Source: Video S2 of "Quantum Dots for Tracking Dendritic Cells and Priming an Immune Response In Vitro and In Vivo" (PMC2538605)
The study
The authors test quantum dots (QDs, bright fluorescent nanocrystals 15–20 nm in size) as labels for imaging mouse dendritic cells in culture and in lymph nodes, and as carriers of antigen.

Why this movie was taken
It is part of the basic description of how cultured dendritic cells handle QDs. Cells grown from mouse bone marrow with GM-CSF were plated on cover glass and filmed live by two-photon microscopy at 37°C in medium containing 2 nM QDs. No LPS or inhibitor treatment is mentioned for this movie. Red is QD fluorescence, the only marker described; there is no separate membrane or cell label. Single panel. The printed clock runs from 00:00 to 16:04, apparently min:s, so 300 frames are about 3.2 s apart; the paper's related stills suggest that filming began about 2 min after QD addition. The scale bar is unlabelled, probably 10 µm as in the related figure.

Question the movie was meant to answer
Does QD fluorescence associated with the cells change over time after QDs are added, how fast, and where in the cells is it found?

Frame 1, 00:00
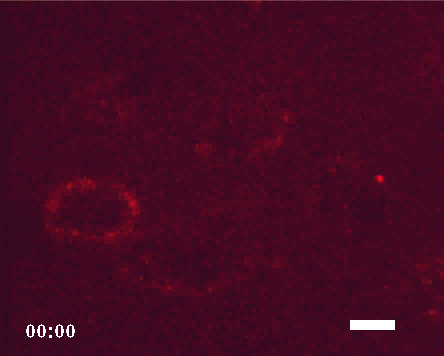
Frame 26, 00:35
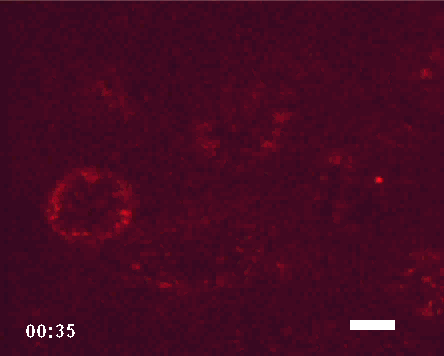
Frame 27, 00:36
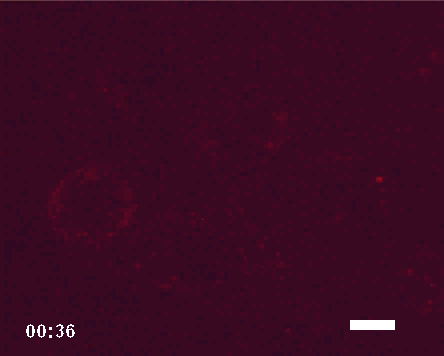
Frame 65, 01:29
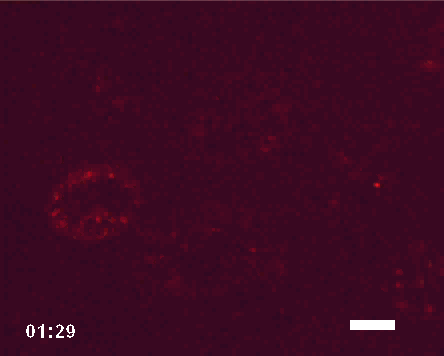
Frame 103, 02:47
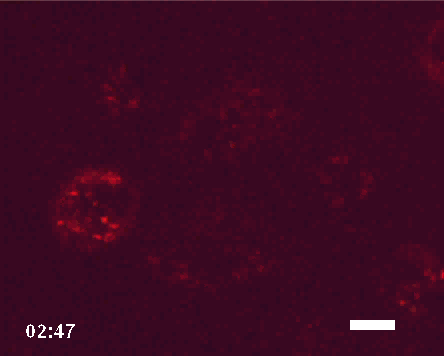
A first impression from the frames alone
The strongest early QD binding site lies on the edge that later becomes the emptiest. Seen: from 00:00 to 00:35 the right edge of this cell is among the brightest parts of its rim. After the shared dimming, by about 00:47-01:22, that edge is weak, while top, left and lower puncta remain visible. A uniform gain change would keep the relative order, so this redistribution is separate from the global step. Later the loaded endosomes pack on the left, and by 14:52-16:04 the right margin is nearly open. Inference: surface-bound QDs may be cleared from one pole by cortical flow (capping) or rapid local endocytosis, which would set up the later asymmetry. The notes explain the asymmetry by nuclear position and do not link it to this early reversal. A tilt or focus change at the dimming step is the main alternative.

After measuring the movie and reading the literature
Bright early cell edge gathers fewer particles later
In one of three dendritic cells measured, the edge that first looked brightest with quantum dots ended up the emptiest, mostly because particle-filled vesicles built up everywhere else rather than because that edge was visibly swept clean.

What cannot be tested comes first: this movie has no membrane, nuclear or actin marker and no z-stack, and no other movie opened (0 of 5) shows a whole cell from quantum dot addition. The cause is therefore inferred.

The pixels do show the reversal, in 1 of 3 cells measured. Right-edge signal over the whole-rim mean falls from 1.37 in frames 1-6 to 0.72 in 61-69 and about 0.5 in 98-115. A local background plane lowers the start to 1.27 but keeps the change. The two other cells keep their right sectors above average to the end (1.15 and 1.07). In frames 1-13 the right is brightest in all 3 cells, so part of the early excess may be a shared bias.

The account needs changing. The right leads alone only to about frame 17; the left then catches it while the right stays nearly level. The drop at frame 27 is gain-like and keeps the pattern. Frames 30-32 then go nearly dark across the whole field and return at another level. Across that gap the right loses about 30% relative to the rest. The plane did not change greatly, judged by control-pair correlations; a small focus or shape change remains open. The cell outline is taller after the gap, but was already rising before it.

From frame 34 to 115 the right edge is not cleared on balance: it dips, then ends higher (296 to 409), while the other sectors rise two- to three-fold as vesicles form. No band is seen travelling round the rim, as a cap would, and a thin line remains. Capping is not supported, although it cannot be tested inside the dark frames.

Why few vesicles form on the right is less certain than I first wrote. A vesicle-free oval lies right of centre from frame 70. A nucleus there would leave little cytoplasm, and the paper shows nuclei free of quantum dots. But a better outline puts the dark zone near the centre in frames 1-69, when the reversal has already occurred. Since the whole interior is dark then, this neither places nor excludes the nucleus. I give the unequal-filling reading 0.55.

The source paper describes the ring-to-vesicle sequence and pictures this cell, but plots no edge comparison. The nearest known capping, of virus-like particles on dendritic cells in under 5 min, gathers particles at one pole, unlike this. What is left as new is a detail of one cell in one slice.

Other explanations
(a) Focus/tilt or shape change around the blackout. For: blackout and changed level; cell outline height 66, 70, 73 px before and 82, 83 px after, then 77, 72. Against: height was already rising, and the noisy 27-29 outline was already tall (88 px), so the change may precede the blackout; cross-gap correlation is like equal-spaced controls (cell 0.78 vs 0.76-0.87; upper 0.78 vs 0.67-0.87; lower 0.74 vs 0.60-0.83), so no large plane change. About 0.5 for the step, 0.15 for everything.
(b) Capping/cortical flow. For: real relative loss in about 7 s, and the dark zone moves right only afterwards. Against: no band travels round the rim in readable frames, the thin right line persists, its signal then ends higher; 2 of 3 cells show no reversal. About 0.08. Not testable inside frames 30-32.
(c) Rapid local endocytosis at the right. For: a few puncta at lower right after frame 34. Against: puncta arise in the other sectors too. About 0.12.
(d) Whole-cell rotation: inconsistent best angles (-160°, -115°, +55°). About 0.08; not excluded.
(e) Shared right-side bias of illumination/background early. For: right brightest in 3 of 3 cells in frames 1-13; background gradient 0.04-0.05 per px. Against: 1.27 remains after plane subtraction, and the pattern survives the frame-27 drop. About 0.25 as a contributor to the early excess, not to the later growth elsewhere.

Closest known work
PMC2538605 (opened): same cell; ring, then vesicles, then nuclear exclusion. What is left as new is only which edge was brighter first, in 1 of 3 cells. PMC11757119 (opened, passages): virus-like particles on dendritic cells stay on the outer membrane, then polarise to one region in under 5 min with cortical actin loss; closest form of the proposed capping. Differs: there particles gather in one pole and one compartment; here vesicles form in most sectors and no cap is seen. PMC2898766 (opened, passages): QDs enter by invagination and later lie around nuclei in breast cells; no early-edge comparison found in the passages. PMC10354229, PMC4930482 (listings only): perinuclear endosome clouds.

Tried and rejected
Uniform background replaced by local plane. Rotation matching inconsistent. Blackout not singled out by control-pair correlation. First void measure merged with the neighbour before frame 76; redone with a cell-only edge, and the result went against my earlier emphasis on the nucleus. Void-to-edge gaps dropped as erosion floors. Single frames 27-29 are noisy and quantised. Five other movies cannot test it.

